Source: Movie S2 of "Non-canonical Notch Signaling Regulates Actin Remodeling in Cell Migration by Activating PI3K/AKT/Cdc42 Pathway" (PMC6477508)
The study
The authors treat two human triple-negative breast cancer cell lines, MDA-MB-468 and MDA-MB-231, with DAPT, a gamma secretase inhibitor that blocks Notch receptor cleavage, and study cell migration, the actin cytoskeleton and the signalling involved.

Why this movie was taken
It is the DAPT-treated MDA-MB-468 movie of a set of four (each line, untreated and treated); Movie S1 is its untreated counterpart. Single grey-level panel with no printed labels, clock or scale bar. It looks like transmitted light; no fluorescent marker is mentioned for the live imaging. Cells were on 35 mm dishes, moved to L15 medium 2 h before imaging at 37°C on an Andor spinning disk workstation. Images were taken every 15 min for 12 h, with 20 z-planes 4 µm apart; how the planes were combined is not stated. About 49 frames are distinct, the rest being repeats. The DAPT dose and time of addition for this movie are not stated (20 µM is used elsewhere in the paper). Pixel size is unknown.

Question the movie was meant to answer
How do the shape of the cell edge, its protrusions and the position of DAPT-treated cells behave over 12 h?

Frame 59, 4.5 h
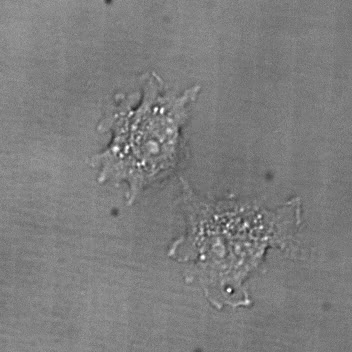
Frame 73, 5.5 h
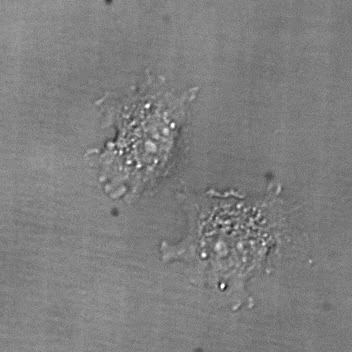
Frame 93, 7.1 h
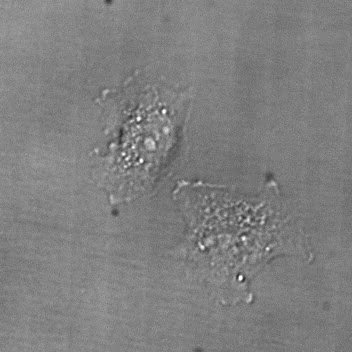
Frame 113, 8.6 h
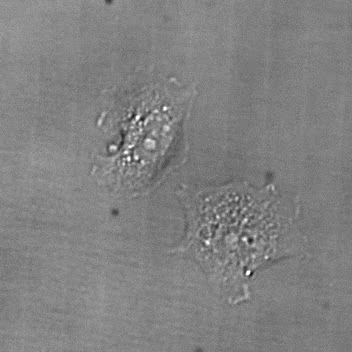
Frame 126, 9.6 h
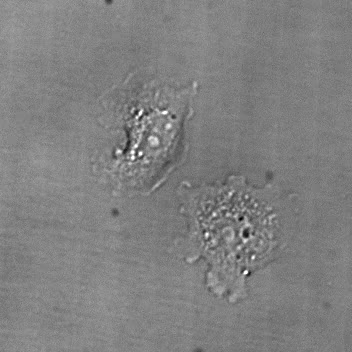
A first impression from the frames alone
One foot switches on and off for about 7 h with its tip returning to nearly the same spot. Seen: the foot is clear at 4.5-5.5, 6.2-6.8, 7.8, 8.5, 9.2, 9.9-10.4 and 11.2-11.7 h, and weak or missing at about 7.1-7.5, 8.2, 8.6, 9.5, 10.9 and 12.0 h. By eye its tip stays within about a fifth of the cell's initial diameter, although the body and granules rearrange. From 7.8 h it returns roughly every 0.7-1.3 h, which hints at a rhythm, but 15 min sampling is too coarse to prove one. Known: actin ruffles can rise and fold back over an attached sheet. Inference: a long-lived adhesion or unseen thin sheet may act as a spatial memory, so that actin restarts in place instead of advancing. That would be a concrete way for a busy edge to produce no travel. Focus changes could exaggerate the off states.

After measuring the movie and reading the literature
A cell corner repeatedly fades and regrows
In one of two drug-treated breast cancer cells, a corner puts out a small foot, loses it and puts it out again at nearly the same spot over about 8 hours, with no provable rhythm; an untreated cell showed one similar loss and regrowth.

What could not be tested comes first: no adhesion, actin or membrane marker exists, the single z-planes are not available, and there is one cell with this foot. Cause and any drug effect are therefore open.

The rounder DAPT-treated cell does keep putting out a foot in one place. It appears at about 3.8 h, is continuous until 6.9 h, then is clearly off in 6 of 30 later acquisitions, in five episodes (7.7, 8.2, 8.9, 9.4-9.7, 11.0 h), each followed by a return. In 23 visible frames its bright part stays within 10 px of its mean, 12% of the cell's initial diameter. Its sector is bright in half of the frames, against at most a third if bright edge patches are turned at random. The first reader's observation holds, with corrections: the early part is continuous, two of the listed off states are only dim, and the later foot sits about 8 px further in and follows the body. It is also not the only recurrent place: the lower edge and the gap between the cells recur too.

The off states look mostly real. Frame by frame, the foot changes with the concave edge beside it, not with granules, neighbour or lower edge. Against this, some static dust co-varied with the foot at 7-10 h, and the foot is generally brighter when the granules are sharper, so an imaging contribution remains possible.

The favoured reading is a lasting corner from which short ruffles or sheets come and go. A foot base stays above empty background in 4 of 6 off frames; in 2 of 6 it does not, though a faint bent edge may be seen. That is modest support. Shape bias without any adhesion would look much the same. A memory surviving full loss of the protrusion is neither needed nor excluded.

The suggested rhythm fails: after 7 h the signal is no more periodic than its shuffles (p about 0.8-0.9). One untreated MDA-MB-468 cell also lost a side foot at 7.9-8.2 h and regrew it on the same flank, so the behaviour need not depend on DAPT.

The paper reports less plate-like protrusion and motility with DAPT; Figure 6A has hourly thumbnails to 8 h and recurrence is not mentioned. Lamellipodia favoured at adhesive corners and repeated protrusion beside adhesions without advance are known in fibroblasts. What remains is a one-cell example over hours, scored low.

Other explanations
1. Focus or z-combination makes an ever-present foot flicker (about 12% as sole cause; a contribution at 7-10 h possible). For: how the 20 z-planes were combined is not stated; two of four dust spots co-vary positively with the foot at 7.1-10 h; foot level follows granule sharpness over the whole period (0.51). Against: frame-to-frame changes of granules, neighbour and other edges do not follow the foot; dust is static in the image and may not report sample focus. Not testable without the z-planes.
2. Ordinary ruffling biased to a few convex parts of the edge by cell shape or by the neighbour, with no adhesion holding the place (about 15%). For: several recurrent sites, foot follows the body, base not detectable in 2 of 6 off frames. Against: nothing decisive.
3. Random protrusion evenly round the edge (about 3%). Against: 50% occupancy against a 30-33% limit; the rotation null ignores cell shape.
4. A clock or excitable oscillator (about 3%). Against: p > 0.8, irregular gaps; 15 min sampling aliases faster cycles.
5. A DAPT effect (about 2%): not testable with one or two cells per movie; one untreated cell does a similar thing.

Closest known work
Nearest opened: PMC3237434 (passages). On square islands fibroblasts place focal adhesions in corners and, after PDGF, extend lamellipodia mainly from corners, some rising and folding back; without paxillin the preference is lost. Same: protrusion favoured at a corner. Differs: micropatterns, growth factor, 30 min. 
PMC4167701 (passages): lamellipodia near adhesions cycle out about 38 s and back about 28 s, and adhesions mature where net advance stalls. Same: repeated protrusion without advance. Differs: fibroblasts, seconds, integrin imaged.
PMC8942371 (passages): protrusion-retraction cycles as probing, limited by local Rac1; no return to one site over hours in the passages read.
PMC3086868 and PMC7407199: abstracts only.
Left as new: only a one-cell record, over hours, of a foot coming back in a DAPT-treated MDA-MB-468 cell. Searches covered titles and abstracts of open papers only.

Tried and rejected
Rhythm: none after 7.1 h; the p = 0.046 result from 4.6 h is a 7.7 h trend. Global focus, camera drift and repeated frames as sole cause: not supported. Leftmost-tip tracking at low threshold was discarded because it caught background specks; a bright-part centroid was used. The ring test on the neighbour cell cannot be used as a second cell, because its hot sector lies in the gap between the cells. Movie 1 outline tips are jumpy; the box signal and contact sheet were used instead. Dust correlation of 0.955 weakened when re-measured.

